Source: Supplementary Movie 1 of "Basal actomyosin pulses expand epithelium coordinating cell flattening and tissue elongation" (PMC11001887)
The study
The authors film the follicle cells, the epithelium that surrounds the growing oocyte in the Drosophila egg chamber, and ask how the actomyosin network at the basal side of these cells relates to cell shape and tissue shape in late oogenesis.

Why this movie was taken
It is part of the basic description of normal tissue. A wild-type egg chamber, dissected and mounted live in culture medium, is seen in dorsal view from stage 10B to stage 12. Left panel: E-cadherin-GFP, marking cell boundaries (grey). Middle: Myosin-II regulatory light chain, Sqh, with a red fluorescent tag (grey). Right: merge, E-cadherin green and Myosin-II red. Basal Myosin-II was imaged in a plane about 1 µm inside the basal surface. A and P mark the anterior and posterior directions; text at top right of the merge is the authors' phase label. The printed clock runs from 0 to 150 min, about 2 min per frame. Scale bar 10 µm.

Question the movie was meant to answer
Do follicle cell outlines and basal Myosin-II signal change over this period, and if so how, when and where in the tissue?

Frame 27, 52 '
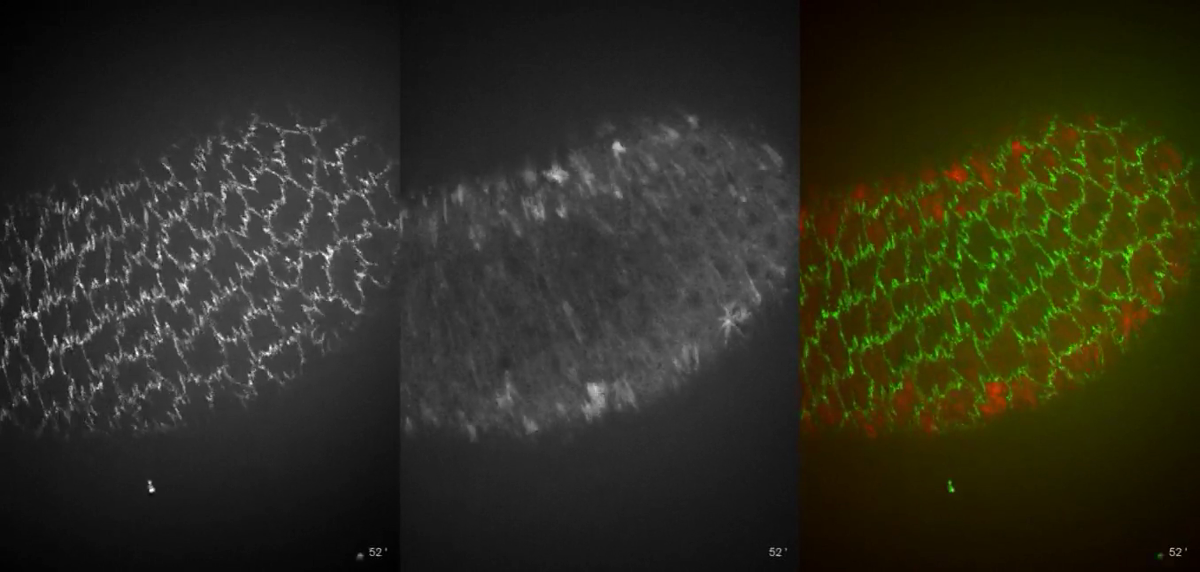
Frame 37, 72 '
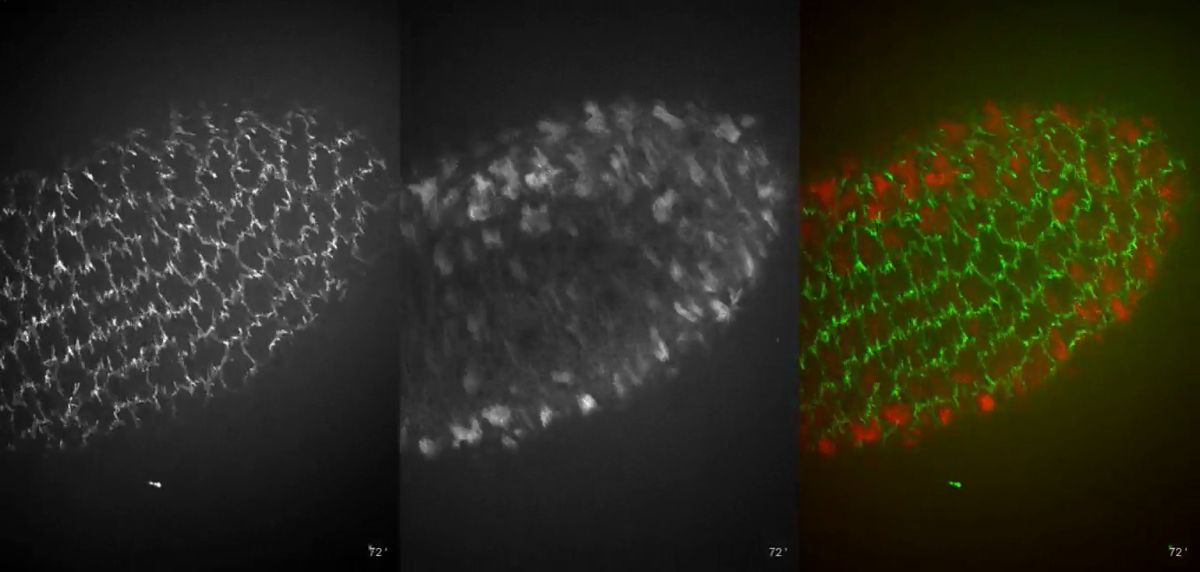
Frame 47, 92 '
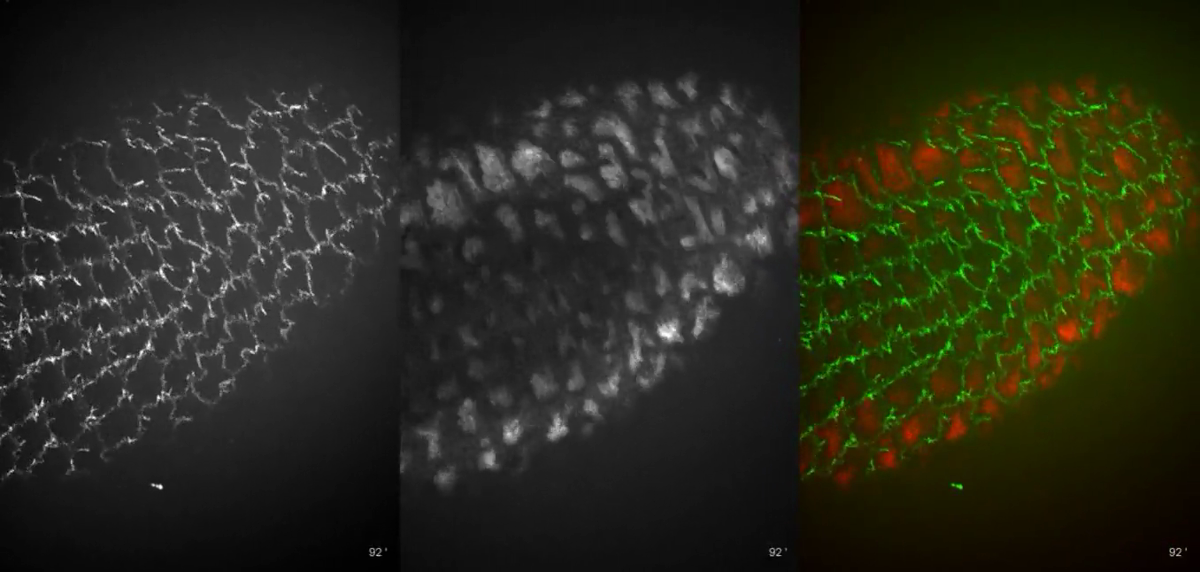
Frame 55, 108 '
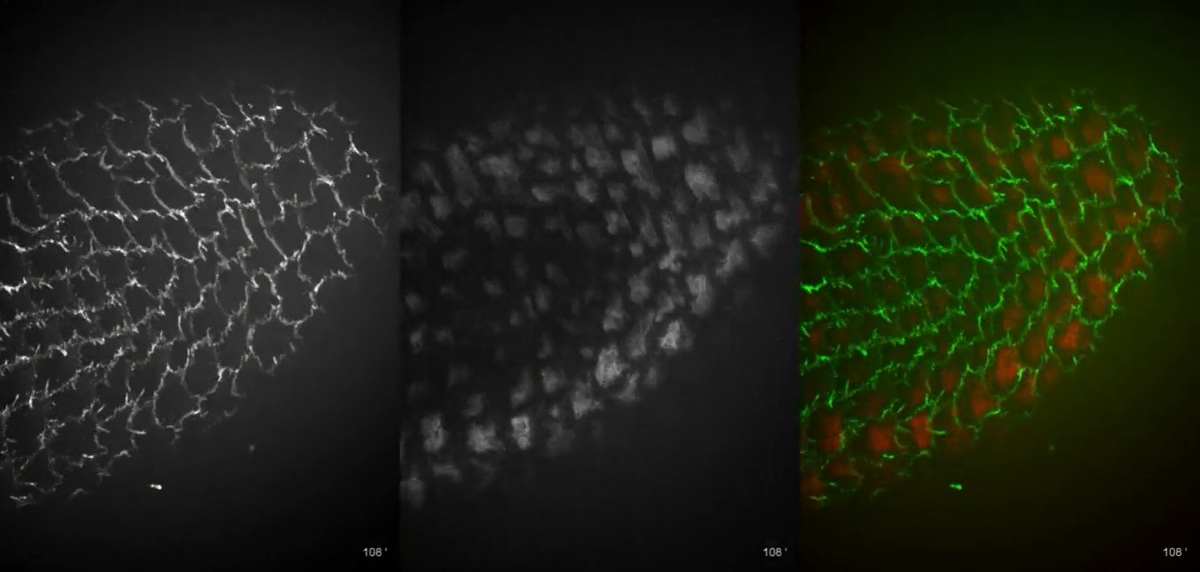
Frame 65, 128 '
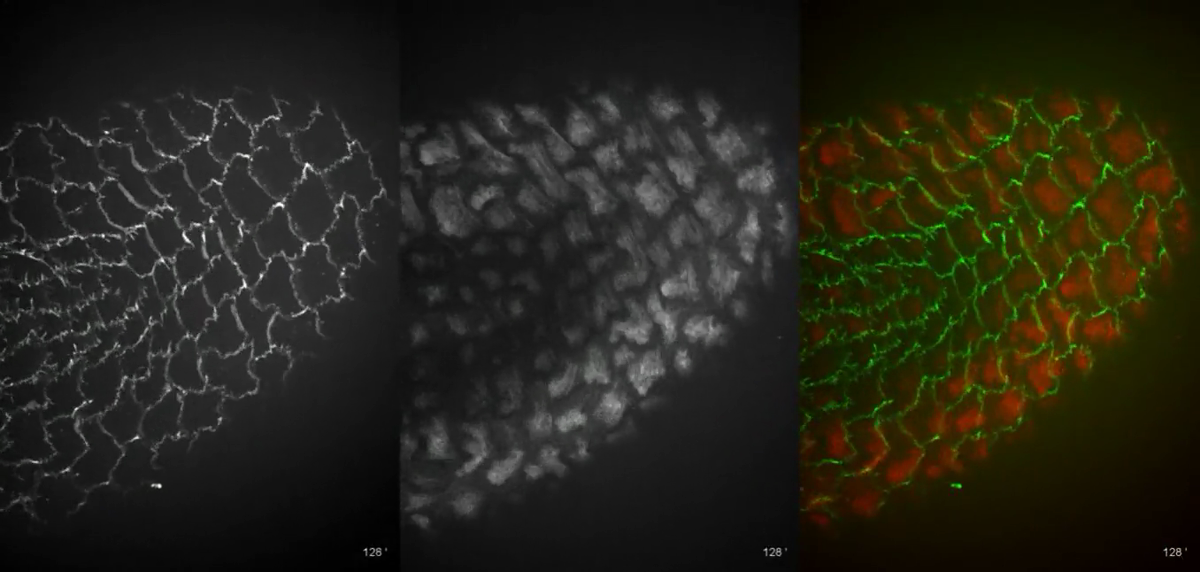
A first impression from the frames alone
Cells enlarge while holding a condensed medial Myosin-II network. Frames: streaks give way to separate patches with dark margins, and the E-cadherin outlines around them then open and enlarge. Established: sustained basal actomyosin is usually expected to shrink or restrain a basal surface. Inference: the network may be resisting imposed stretch, flattening the cell by squeezing its volume sideways, or be poorly coupled to the junctions. The movie cannot order cause and effect.

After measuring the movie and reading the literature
Some egg follicle cells widen with central myosin
In this fly egg chamber some posterior follicle cells widen while keeping a central patch of the contractile protein myosin, but most followed cells do not do both, and the source paper already reports the effect as its main result.

Follicle cells around the fly oocyte carry parallel actin-Myosin bundles on their basal face. In this movie the early streaks are replaced from about frame 28-37 by bright medial patches with dark margins, and many cell outlines later look smoother and larger. That much is seen.

The joint claim, that cells enlarge while holding a condensed network, is weaker when cells are followed. From frame 46 to 65, 7 of 11 posterior and flank cells enlarged, but only 3 of 11 also kept 80% of their Myosin; all 3 are posterior, and none of 5 flank cells qualifies. From frame 59 to 74, 7 of 13 posterior cells did both, with the largest gains in poorly outlined rim cells. Compaction is not held: core/rim Myosin fell in 11 of 11 cells between frames 46 and 65. In contrast only 2 of 12 dorsal-middle cells enlarged and none kept 80% of Myosin. Myosin predicts growth across regions but not within the posterior/flank group, and centre polygons do not grow steadily. A single plane on a curved surface, bleaching and a brightness step remain uncorrected. The claim therefore holds for some posterior cells of one chamber.

Cause and mechanism are untested in the movie. The source paper tests them. It plots basal Myosin and area by phase, resolves area by depth, shows actomyosin following area increase, cell height roughly halving, near-zero recoil in spreading cells, and loss of spreading when nurse-cell dumping is blocked. Rho1 inhibition leaves the increasing phase normal but keeps spreading-phase cells small, about 140 against 300 µm². This overrules my earlier reading of the single Rho1DN movie, where outlines grew; the network probably contributes late. The authors conclude it stabilises or reinforces expansion and does not generate it.

Best account, about 65%: oocyte pressure and Rac1 ruffles enlarge the cells, and a low-tension medial network stabilises them. A more active role remains possible (about 15%); a taut restraint is disfavoured, since recoil is lost and Rho1-inhibited cells are smaller. Of the first reader's three ideas, weak load-bearing survives best, simple resistance least.

The nearest opened independent study finds the opposite sign at an earlier stage. Nothing of substance is new: the phenomenon, its paradox and its main tests are the published result, and this movie supports it only partly at the level of single cells.

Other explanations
1. Network actively helps spread or flatten the cell. For: Rho1DN and Talin RNAi cells stay small, Paxillin overexpression enlarges them, Rho1 photo-activation promotes spreading. Against: actomyosin follows area, little recoil, Rho1DN height reaches the wild-type end value (Fig. 4g). About 15%.
2. Taut network resisting imposed stretch. For: dumping drives spreading. Against: recoil of 0.01 µm/s in the spreading phase; loss of Rho1 should enlarge cells, but they are smaller. About 8%.
3. Optical, as a full explanation: a single plane on a curved, moving surface. For: rim cells rotate into view, the dorsal middle dims and shrinks, brightness step at frames 53-55, polygons do not grow steadily. Against: authors' depth-resolved basal area rises more than apical area (Suppl. Fig. 2e) and cross-sections show flattening (Fig. 4a). About 12% for this movie's apparent growth; low for the phenomenon.
'Poor coupling to junctions': disconnected filaments fit, but adhesions recover; not separately tested.

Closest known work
PMC11001887 (opened, source): same observation, same movie, same paradox, and most proposed tests. Nothing of biological substance is left as new; what I add is a per-cell count for Movie 1 (3 of 11, then 7 of 13) and that the patch widens, which Suppl. Fig. 3b already implies.
PMC7263567 (opened): integrin-mutant follicle cells; Myosin goes with basal contraction. Same epithelium, earlier stage, opposite sign.
PMC4359740 (opened): TGF-beta-dependent flattening of anterior stretched cells with Myosin at remodelling junctions. Different cells, stage and location.
PMC11518831 (abstract only): C. elegans spermatheca, stretch activates Rho. Different tissue.
Apical stress fibres scaling with area in pupal thorax: cited in the source Introduction, not opened.

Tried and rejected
Ridge-filter segmentation failed, replaced; TV-L1 tracking gave no output. First lag analysis gave NaN, redone, positive control passed. Myosin at frame 46 predicts growth over 23 cells (Spearman 0.62, p=0.001) but not within the 11 wave/flank cells (0.08, p=0.81): regional, not a cell-level relation. The paper's positive cell-level Myosin-area relation was not reproduced here. Supplementary Movie 2 areas rejected: ruffling cells over-split, and its pre-wave panel segments larger than the spreading panel. LifeAct: wild-type posterior 1206 -> 1246 px and Rho1DN 1211 -> 1743 px, opposite to the paper's direction; wild-type late frames over-split, so no genotype comparison is claimed; core/edge ends equal. 'Myosin maintained' as a general statement withdrawn: it fails in the 5 flank cells.

